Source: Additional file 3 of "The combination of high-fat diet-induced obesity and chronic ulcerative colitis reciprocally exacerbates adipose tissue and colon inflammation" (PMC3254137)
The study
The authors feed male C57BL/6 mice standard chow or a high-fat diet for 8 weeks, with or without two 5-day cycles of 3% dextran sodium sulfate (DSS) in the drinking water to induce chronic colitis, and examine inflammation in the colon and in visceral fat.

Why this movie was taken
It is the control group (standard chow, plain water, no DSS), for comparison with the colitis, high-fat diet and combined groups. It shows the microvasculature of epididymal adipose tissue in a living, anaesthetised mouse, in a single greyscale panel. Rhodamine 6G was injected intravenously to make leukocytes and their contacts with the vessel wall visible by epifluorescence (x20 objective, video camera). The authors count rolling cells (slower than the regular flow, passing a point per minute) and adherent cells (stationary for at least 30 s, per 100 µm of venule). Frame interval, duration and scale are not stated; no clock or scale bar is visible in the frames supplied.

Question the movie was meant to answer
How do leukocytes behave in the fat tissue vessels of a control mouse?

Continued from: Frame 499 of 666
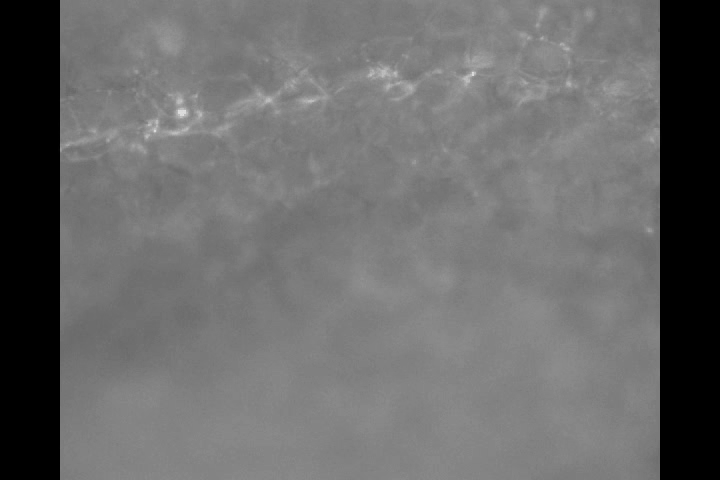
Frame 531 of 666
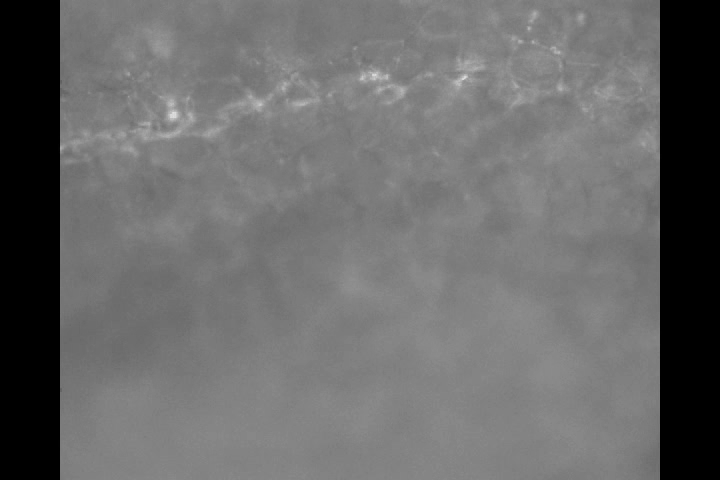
Labelled cells, probably leukocytes, pass the round body along the boundary strand while the fat pad rocks as one piece, probably with breathing. The tissue shifts back by 507, out again by 523 and back by 531, and the round body, strand junction and beaded outline keep their spacing, so they remain fixed in the tissue. The specks do not: at 499–505 they lie on one side of the round body, and in the next recorded view, 507–515, specks stand on its other side, about as far on as the previous step had carried them. Identity between views is a guess, because several specks are present, but tissue motion cannot produce the change.

The specks beside the body are much weaker at 531, although the tissue is back in nearly the same position. A fleck also appears below the boundary strand at 520 and 526. A small focus difference could account for that one.

The isolated spot from the last note is seen in only two recorded views: bright to 505, then fainter and slightly displaced at 507–515, and absent by 526. That argues against firm adhesion in a stable plane, but a slowly moving cell and a focus change look alike. Rolling cannot be separated from capillary passage, and adhesion remains unmeasured.

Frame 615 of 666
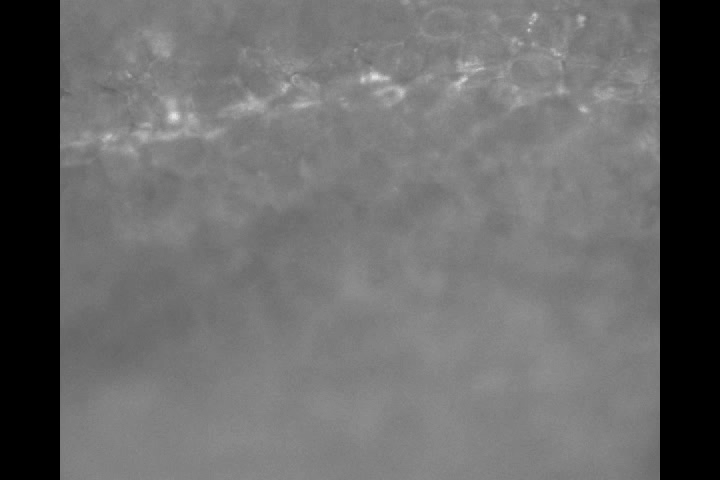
Labelled cells, probably leukocytes, travel along the boundary strand toward and past the round body while the fat pad is almost at rest, apart from a shift at about 555–563. A streak lies on the strand to the outer side of the body at 555–563, a bright patch beside the body at 565–573 and a spot on its other side at 575–579, with nearly equal steps. A second patch appears on the outer side at 601–607 and is nearer the body at 609–615. Beads also show farther along the strand at 573 and 587.

With so little tissue motion, focus change alone cannot explain this order. Several cells are present at once, so single links remain uncertain, but the shared direction is clear, and it is the one taken by the earlier boundary cells. The steps are about twice as large as those of the cell followed toward the short strand, so these cells probably move faster. Without red-cell or plasma flow to compare, slow capillary passage and rolling look alike.

A spot below the beaded adipocyte brightens gradually from 573 to 615 without moving. Faint specks were already there, so stained tissue drifting into focus or a lodged cell would both fit. By 615 the beads soften as a neighbouring oval, probably adipocyte, outline clears, indicating a slight depth change. Adhesion remains unmeasured.

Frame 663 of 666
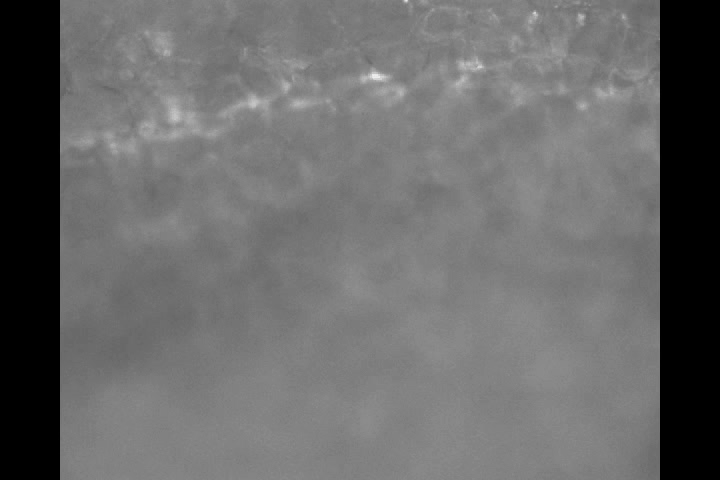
Labelled leukocytes are probably still passing along the boundary vessel, because bright specks keep appearing farther along it while the fat pad is almost still. Specks sit on the strand beside the round body at 617–623, a step on from the patch seen on its outer side at 615. A new spot brightens farther out at 625–631, and later ones lie nearer the body at 633–643, 645–647 and 649–657. Others meanwhile stand beyond the body, with beads along the next stretch of strand at 655. More than one cell is present, so the links are not certain, but the sequence fits continued travel toward and past the body.

Below the body a blurred patch at 633–643 is followed by a sharper fleck somewhat farther on at 647 and again at 657, perhaps a slower cell in a neighbouring small vessel.

By 663 the plane has shifted: the round body and the beads around the probable adipocyte soften as fine strands deeper in the strip clear, so fewer visible beads need not mean detached cells.

The clip therefore ends with probable directed passage of labelled cells in this control. Whether any of them roll cannot be judged without the speed of the blood around them, and firm adhesion is unmeasured.

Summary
Epididymal fat consists of lipid-filled adipocytes wrapped by capillaries that drain into venules. In venules generally, selectins support leukocyte rolling and activated integrins firm adhesion; resting endothelium supports little of either.

In this control, the fat pad rocked as one piece through most of the movie, probably with breathing. From frames 1 to 369, the compact body, boundary spots and long strand kept their spacing, so they were probably stained stroma or vessel wall, although lodged leukocytes were not excluded. Against that fixed background, labelled cells moved. One, probably a leukocyte, could be followed through five recorded views (193–225) from the oblique segment to the foot of a short strand, and a cell at 11–25 ended at the same foot. Blurred spots also came and went in the broad region beside the boundary (115–151, 261–267), probably cells in vessels out of focus.

Between frames 369 and 425 the focus moved to another layer, probably by operator adjustment, and resolved a strand network, a round bright body and a beaded outline around a probable adipocyte. From about 491 to 657, labelled cells repeatedly passed along the boundary strand, predominantly toward and past the round body. By 663 another depth change softened the round body and beads.

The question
The movie answers the question in part. Labelled cells, probably leukocytes, pass through small vessels of the control fat, mostly in one direction along the boundary, and those that can be followed do not stop. The file holds each recorded view for several frames, so fast cells appear only as isolated flashes and only the slower ones can be linked. Rolling cannot be scored: it means moving more slowly than the red cells in the same vessel (PMC7700516), and no venule with a clear lumen and visible flow was in focus (for example 1, 109, 309, 425 and 663). Adhesion cannot be scored either: the fixed spots could be stroma or adherent cells, and without a frame interval the 30-second criterion cannot be applied. The movie is compatible with a quiet control endothelium but does not demonstrate one, and on its own it offers no comparison with the other groups.

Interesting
1. One cell advances at a nearly steady pace at 193–225. If the file plays at ordinary video rate, it covers roughly the width of the later beaded adipocyte each second. Healthy-mouse ear venules gave an average rolling speed of 57 µm/s (PMC7700516), so rolling is possible, but a leukocyte squeezing through a capillary is equally so. Confidence is high that it moves and low on how. Labelled plasma or red cells imaged in the same vessel would decide.

2. Cells in the second layer share one direction along the boundary at about 491–657, with larger steps than the first cell. They could be carried in one capillary or several parallel ones. Confidence is moderate to high for direction and low for single links. Faster imaging at a fixed focus, with a leukocyte-specific antibody, would show paths and speeds.

3. Beads outline a probable adipocyte at 425–499, keeping their spacing. They could be mitochondria-rich endothelial cells or pericytes, resident macrophages, or lodged leukocytes. I am moderately sure they are fixed, but unsure what they are. CD31, NG2, F4/80 and Ly6G labelling with a lipid dye would separate these.

